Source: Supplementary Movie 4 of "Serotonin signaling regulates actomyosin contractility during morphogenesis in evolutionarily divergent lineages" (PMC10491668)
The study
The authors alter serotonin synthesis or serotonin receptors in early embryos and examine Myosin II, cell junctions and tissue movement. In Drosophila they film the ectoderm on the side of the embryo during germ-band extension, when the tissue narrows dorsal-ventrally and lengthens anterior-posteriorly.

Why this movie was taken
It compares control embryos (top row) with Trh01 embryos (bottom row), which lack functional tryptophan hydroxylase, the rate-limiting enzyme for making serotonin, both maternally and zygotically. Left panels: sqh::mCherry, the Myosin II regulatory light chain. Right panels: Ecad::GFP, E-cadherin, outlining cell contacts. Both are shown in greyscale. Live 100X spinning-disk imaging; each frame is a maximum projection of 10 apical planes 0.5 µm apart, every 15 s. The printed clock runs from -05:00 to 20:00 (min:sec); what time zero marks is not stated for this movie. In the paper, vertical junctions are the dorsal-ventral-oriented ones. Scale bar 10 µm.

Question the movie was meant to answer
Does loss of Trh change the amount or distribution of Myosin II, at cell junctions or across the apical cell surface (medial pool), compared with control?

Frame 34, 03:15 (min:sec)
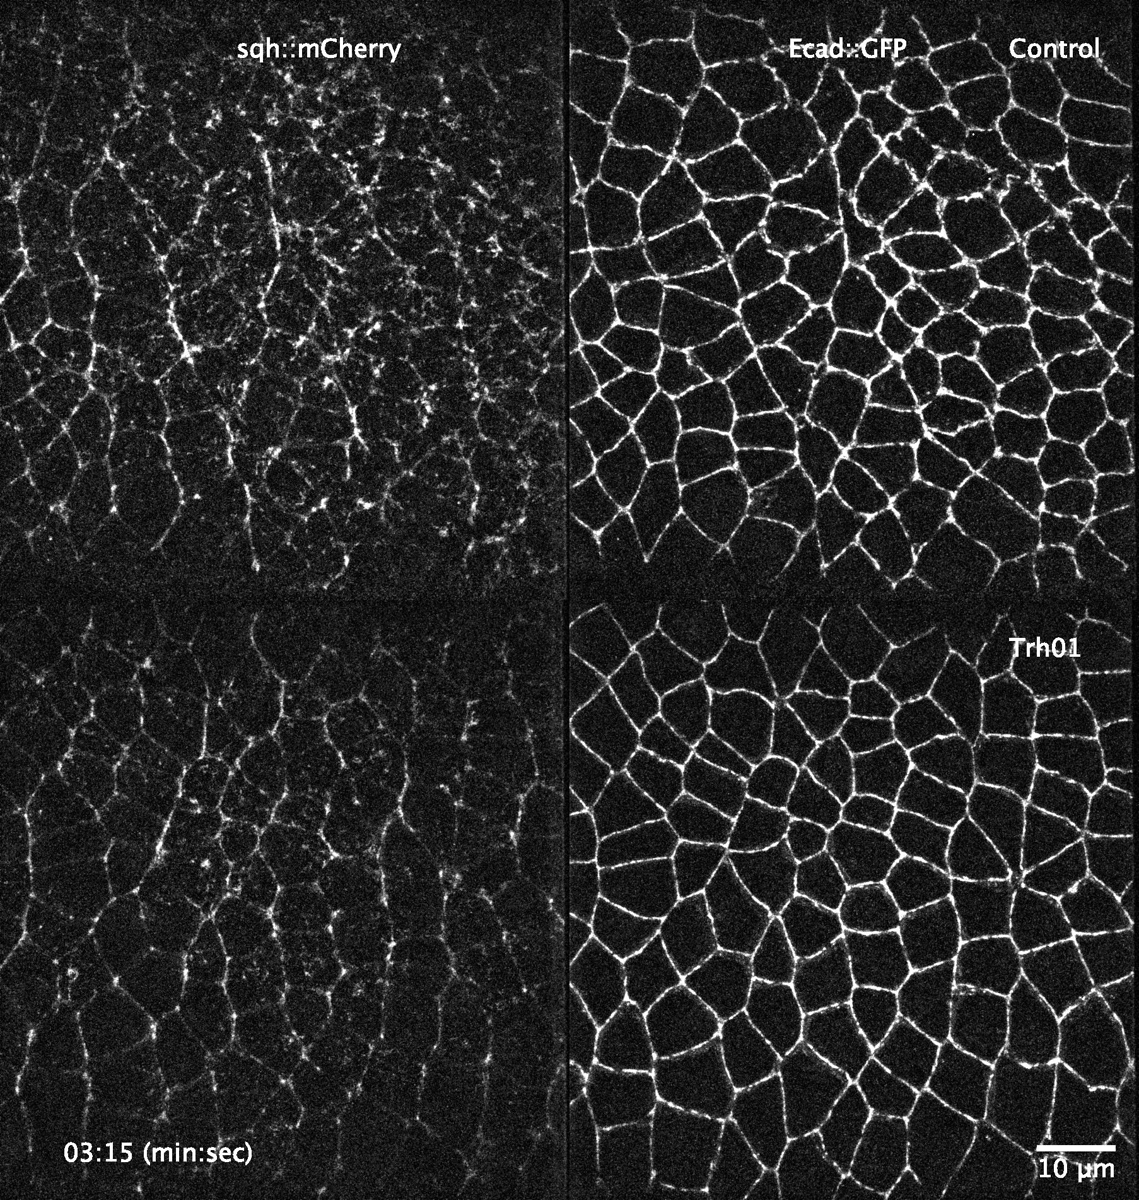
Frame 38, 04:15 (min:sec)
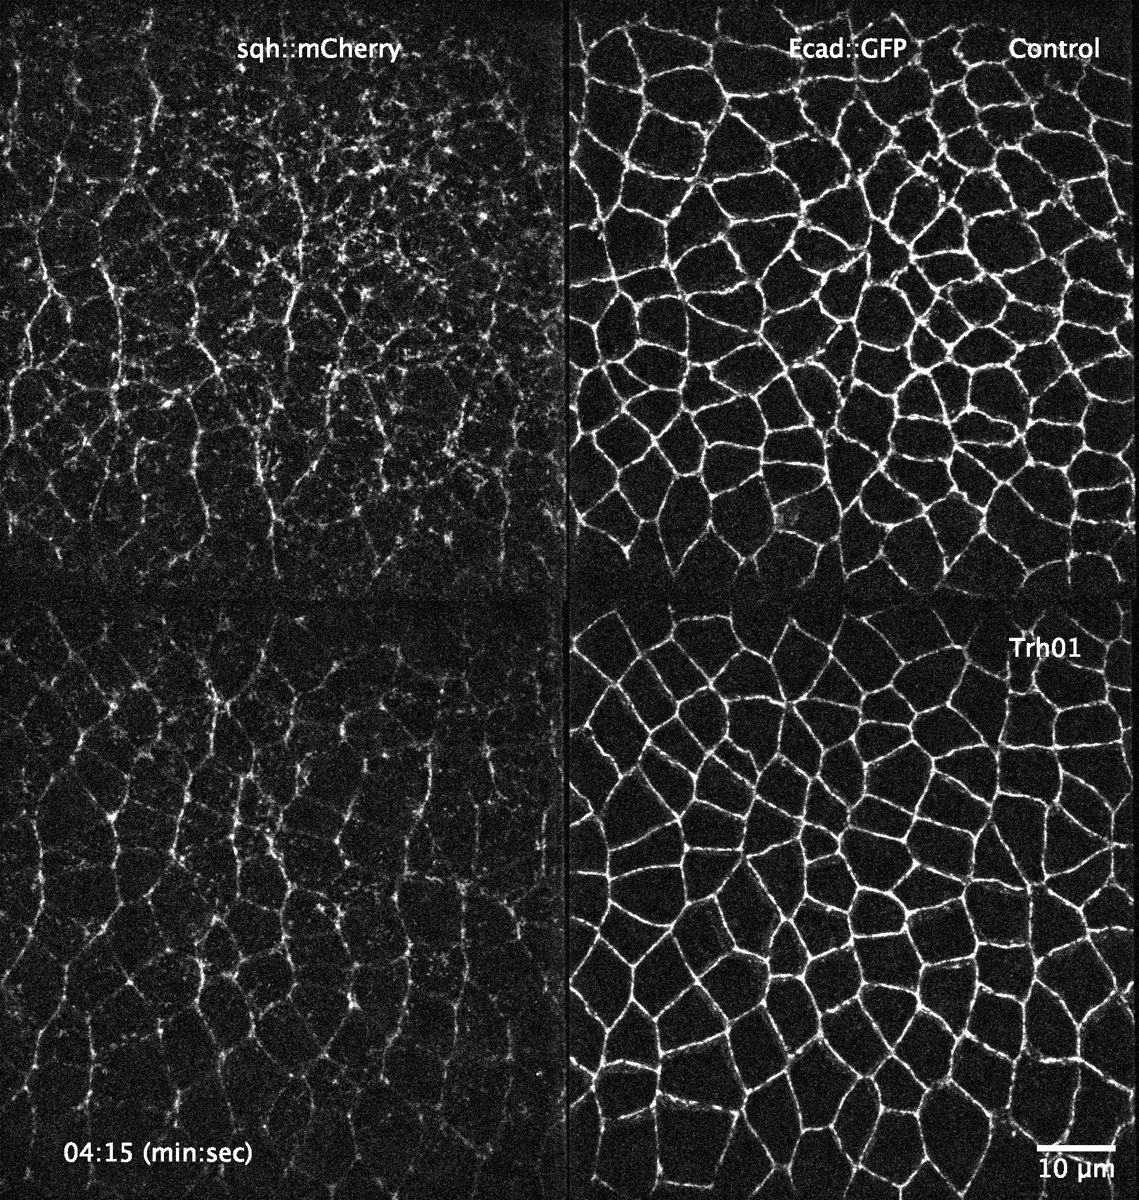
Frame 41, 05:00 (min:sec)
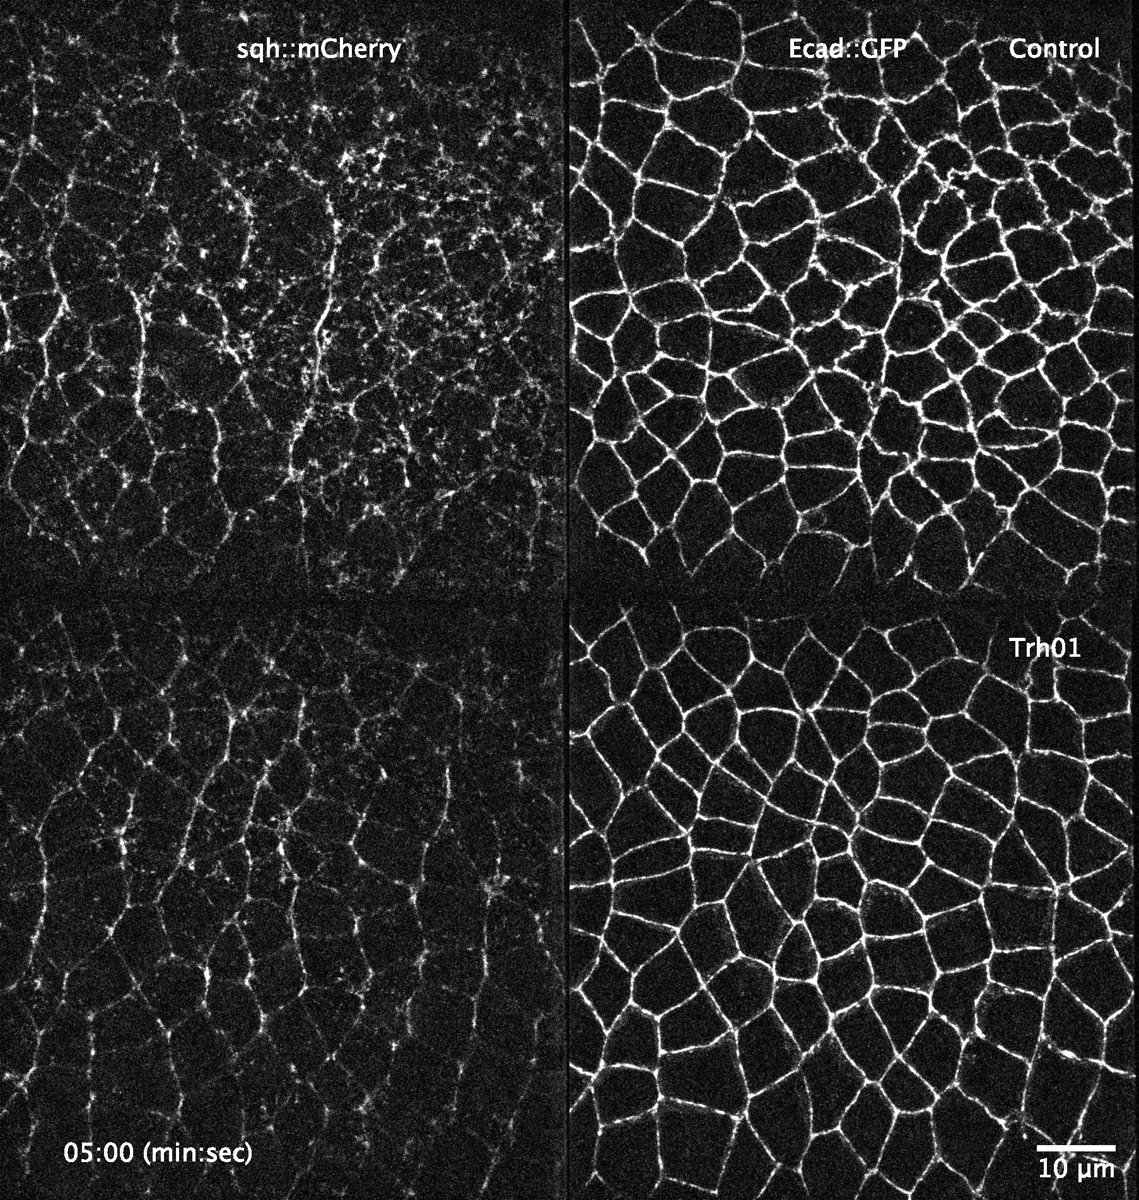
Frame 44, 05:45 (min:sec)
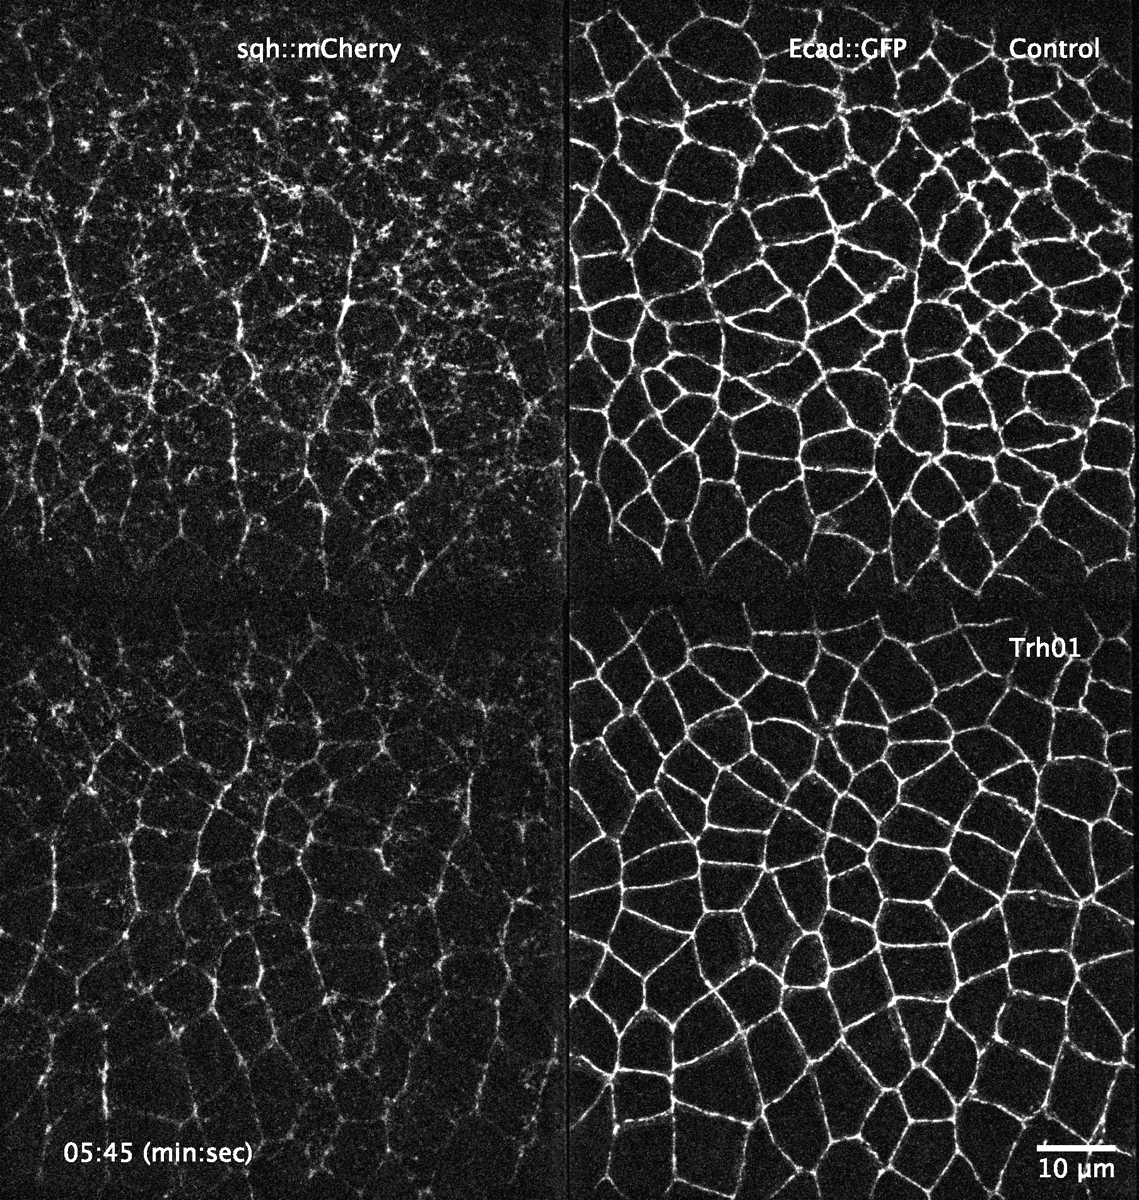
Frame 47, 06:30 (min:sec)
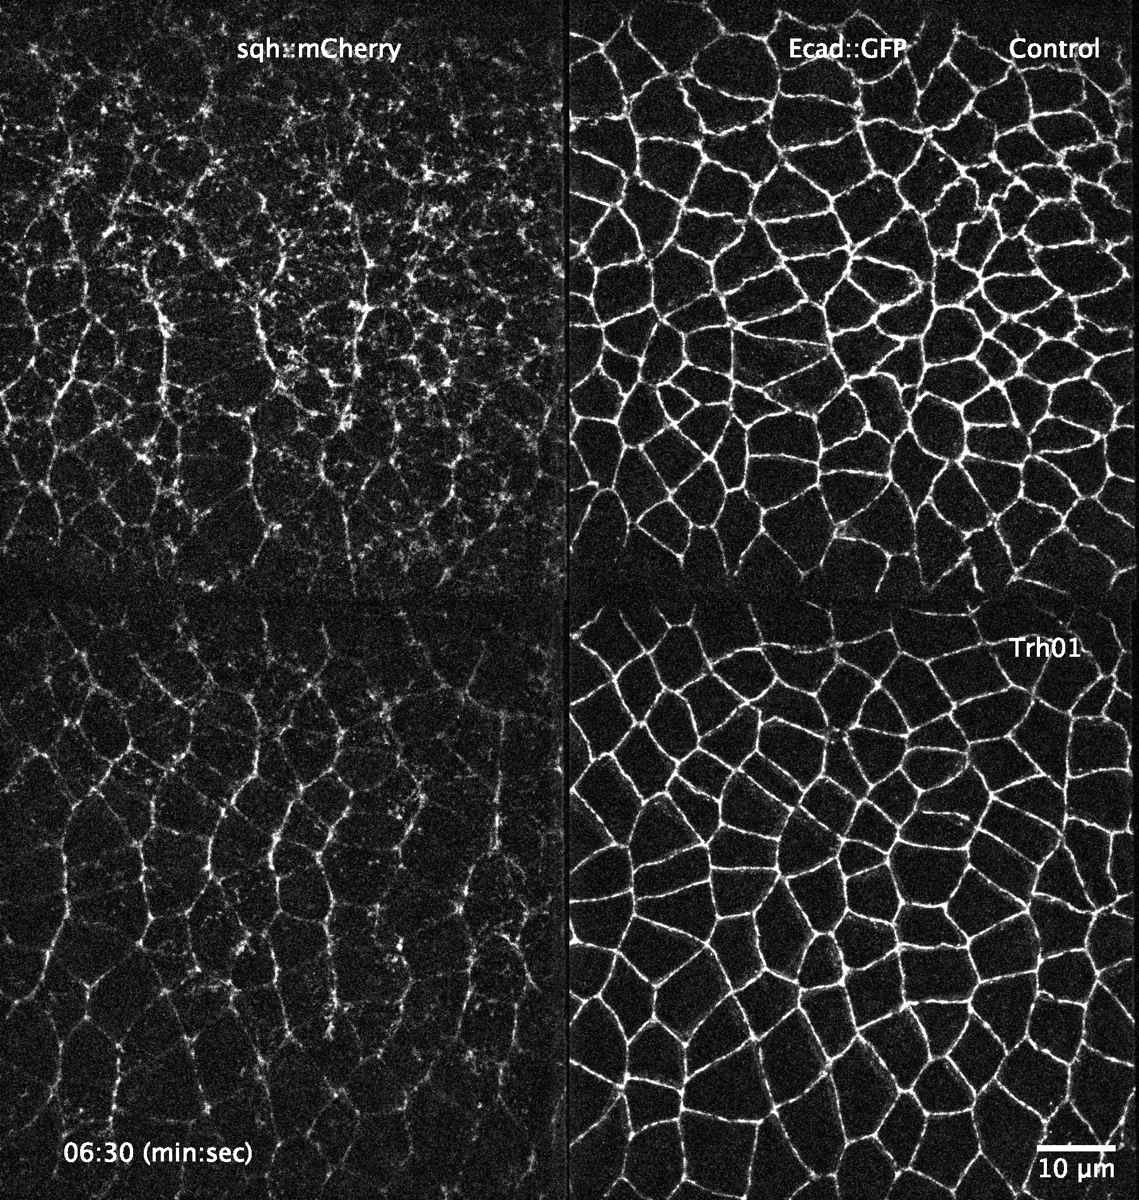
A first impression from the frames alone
Control junctions crumple into zigzags while Trh01 junctions stay mostly smooth. Seen: from about 03:15 many control contacts turn wavy or sharply zigzag, fold and smooth again, and remain continuous. Trh01 contacts bend only briefly, near rare medial clusters. Inference: strong medial pulses may shorten the distance between vertices faster than junction membrane is removed, making crumpling a mechanical readout of the missing medial pool. Serotonin-dependent changes in endocytosis or cortical tension could also explain it. Contact tortuosity is not mentioned in the background and could be a sensitive phenotype.

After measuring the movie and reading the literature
Cell borders look straighter in serotonin-pathway mutants
In five filmed fly embryos lacking serotonin synthesis, its 5HT2A receptor or both steps' normal input, borders between cells were straighter than in all six filmed control embryos, though some embryos with extra serotonin signalling were straighter too and the cause was not tested.

What is not established comes first. Each panel is one embryo, no force or endocytosis was perturbed, and the reader's mechanism, vertices approaching faster than membrane is removed, is not shown: in the main control, chord length does not track bending.

What is seen is clear. During germ-band extension, contacts in this control embryo ripple, fold and smooth again, while Trh01 contacts stay nearly straight. The median contour-to-chord ratio is 1.011-1.012 against 1.004-1.005 from frame 34, with 10-13% against 1-2% of contacts strongly bent. Zigzags are plain in raw frames and medians survive degraded image quality. There is no onset at 03:15; control begins rippled and the mutant straightens over the first minutes.

In the paper's other movies, 5 of 5 panels lacking Trh or 5HT2A (1.0040-1.0053) lie below 6 of 6 distinct controls (1.0059-1.0116; p=0.004). The control shown here is the most rippled of the six, and the gap between groups is narrow. Straightness is also not unique to loss: 4 of 4 overexpression panels are below their own control, two only barely, and one (Movie 3 5HT2A++) is as straight as the mutants without less medial myosin.

Within embryos, contacts flanked by more medial myosin are more bent and contacts with more myosin of their own are straighter, in 4 of 4 panels analysed. The medial link survives correction for length, E-cadherin, area and position in three controls, but is weak in the three noisier ones and near zero or negative in several altered panels. Bending rises and falls with medial myosin within about 15 s, a link lost when contacts are mispaired, but equally strong in Trh01. Across nine altered-control pairs the medial trend is not significant and the junction-to-medial ratio shows none. I therefore infer, at about even odds, that medial pull bends contacts of low tension and that serotonin loss weakens it. E-cadherin amount, endocytosis, and embryo or background differences remain open.

The paper reports the medial myosin loss. I found nothing on contact shape in the passages read, Figs 1 and 2 or the peer review file; its supplementary figures were unavailable. The principle is known from amnioserosa, where ruffled junctions accompany medial pulsatile myosin and a contraction-versus-removal model is given (PMC6291457). What remains new is a germ-band, serotonin-pathway case. Scoring tortuosity in the authors' 7 control and 10 Trh01 embryos would test it.

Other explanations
1. E-cadherin amount or endocytosis leaves surplus junction (about 0.2). For: in amnioserosa more E-cadherin ruffles junctions and less favours junctional myosin; source reports lower E-cadherin in 5HT2A-/-. Against: medial link survives Ecad intensity as covariate; dim-Ecad controls in Movies 3 and 5 are wavier than brighter partners (gain and noise differ). Untested: no membrane or endocytic marker.
2. Embryo, field, stage, genetic background, crowding or stretch (about 0.2). For: 9 of 9 altered panels are straighter than own control, including gain panels; main control is the extreme of 6, with smaller cells (43 vs 48 µm² at f61) and late dorsal enlargement (95th percentile 93 µm² at f97); gap between groups is narrow; one embryo per panel, chosen by the authors. Against: 5 of 5 loss panels below 6 of 6 controls; area and DV position partialled out within frames.
3. Noise, focus or tracing (about 0.05 for the main movie). For: noise inflates the strong-bend fraction, and Movies 3, 5 and 7 controls are dim (SNR 2.7-3.1). Against: visible zigzags, noise titration, and the Movie 6 loss panel is noisier yet straighter (SNR 3.0 vs 4.6).
4. Junctional tension alone (about 0.05). For: junctional sqh is inversely related to tortuosity; Movie 3 5HT2A++ is smooth with more junctional sqh (45.2 vs 38.6). Against: 5 of 5 loss panels have less junctional sqh than own control yet are straighter.

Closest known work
PMC6291457 (opened), the nearest: amnioserosa adherens junctions. Same: straightness = vertex distance/contour; ruffled junctions with medial pulsatile actomyosin and low tension, straight ones with junctional myosin; contraction rate versus junction removal rate, endocytosis. It already states the reader's mechanism. Left as new: only the measured case in germ-band ectoderm of Trh/5HT2A mutants.
PMC6258672 (opened): same ectoderm, medial and junctional MyoII load E-cadherin; treats junction curvature as negligible in its window, unlike the control here.
PMC11175506 (not opened, abstract opening): tension-to-buckling transition folds histoblast junctions; other tissue.
PMC10202830 (not opened, abstract opening): cingulin loss lowers tight-junction tortuosity in cultured cells.

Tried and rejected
Strong-bend fraction across movies: rejected, noise raises it from 0.8% to 12% in Trh01 at SNR about 3. Sharp onset at 03:15: rejected. Chord shortening in the main control: not supported. Junction/medial ratio across genotypes: no relation. Simple clock offset and shared control embryo: rejected. Image cross-correlation in a check was mis-normalised and is not used. Frames with SNR <2 not interpreted. A check failed and gave no data.

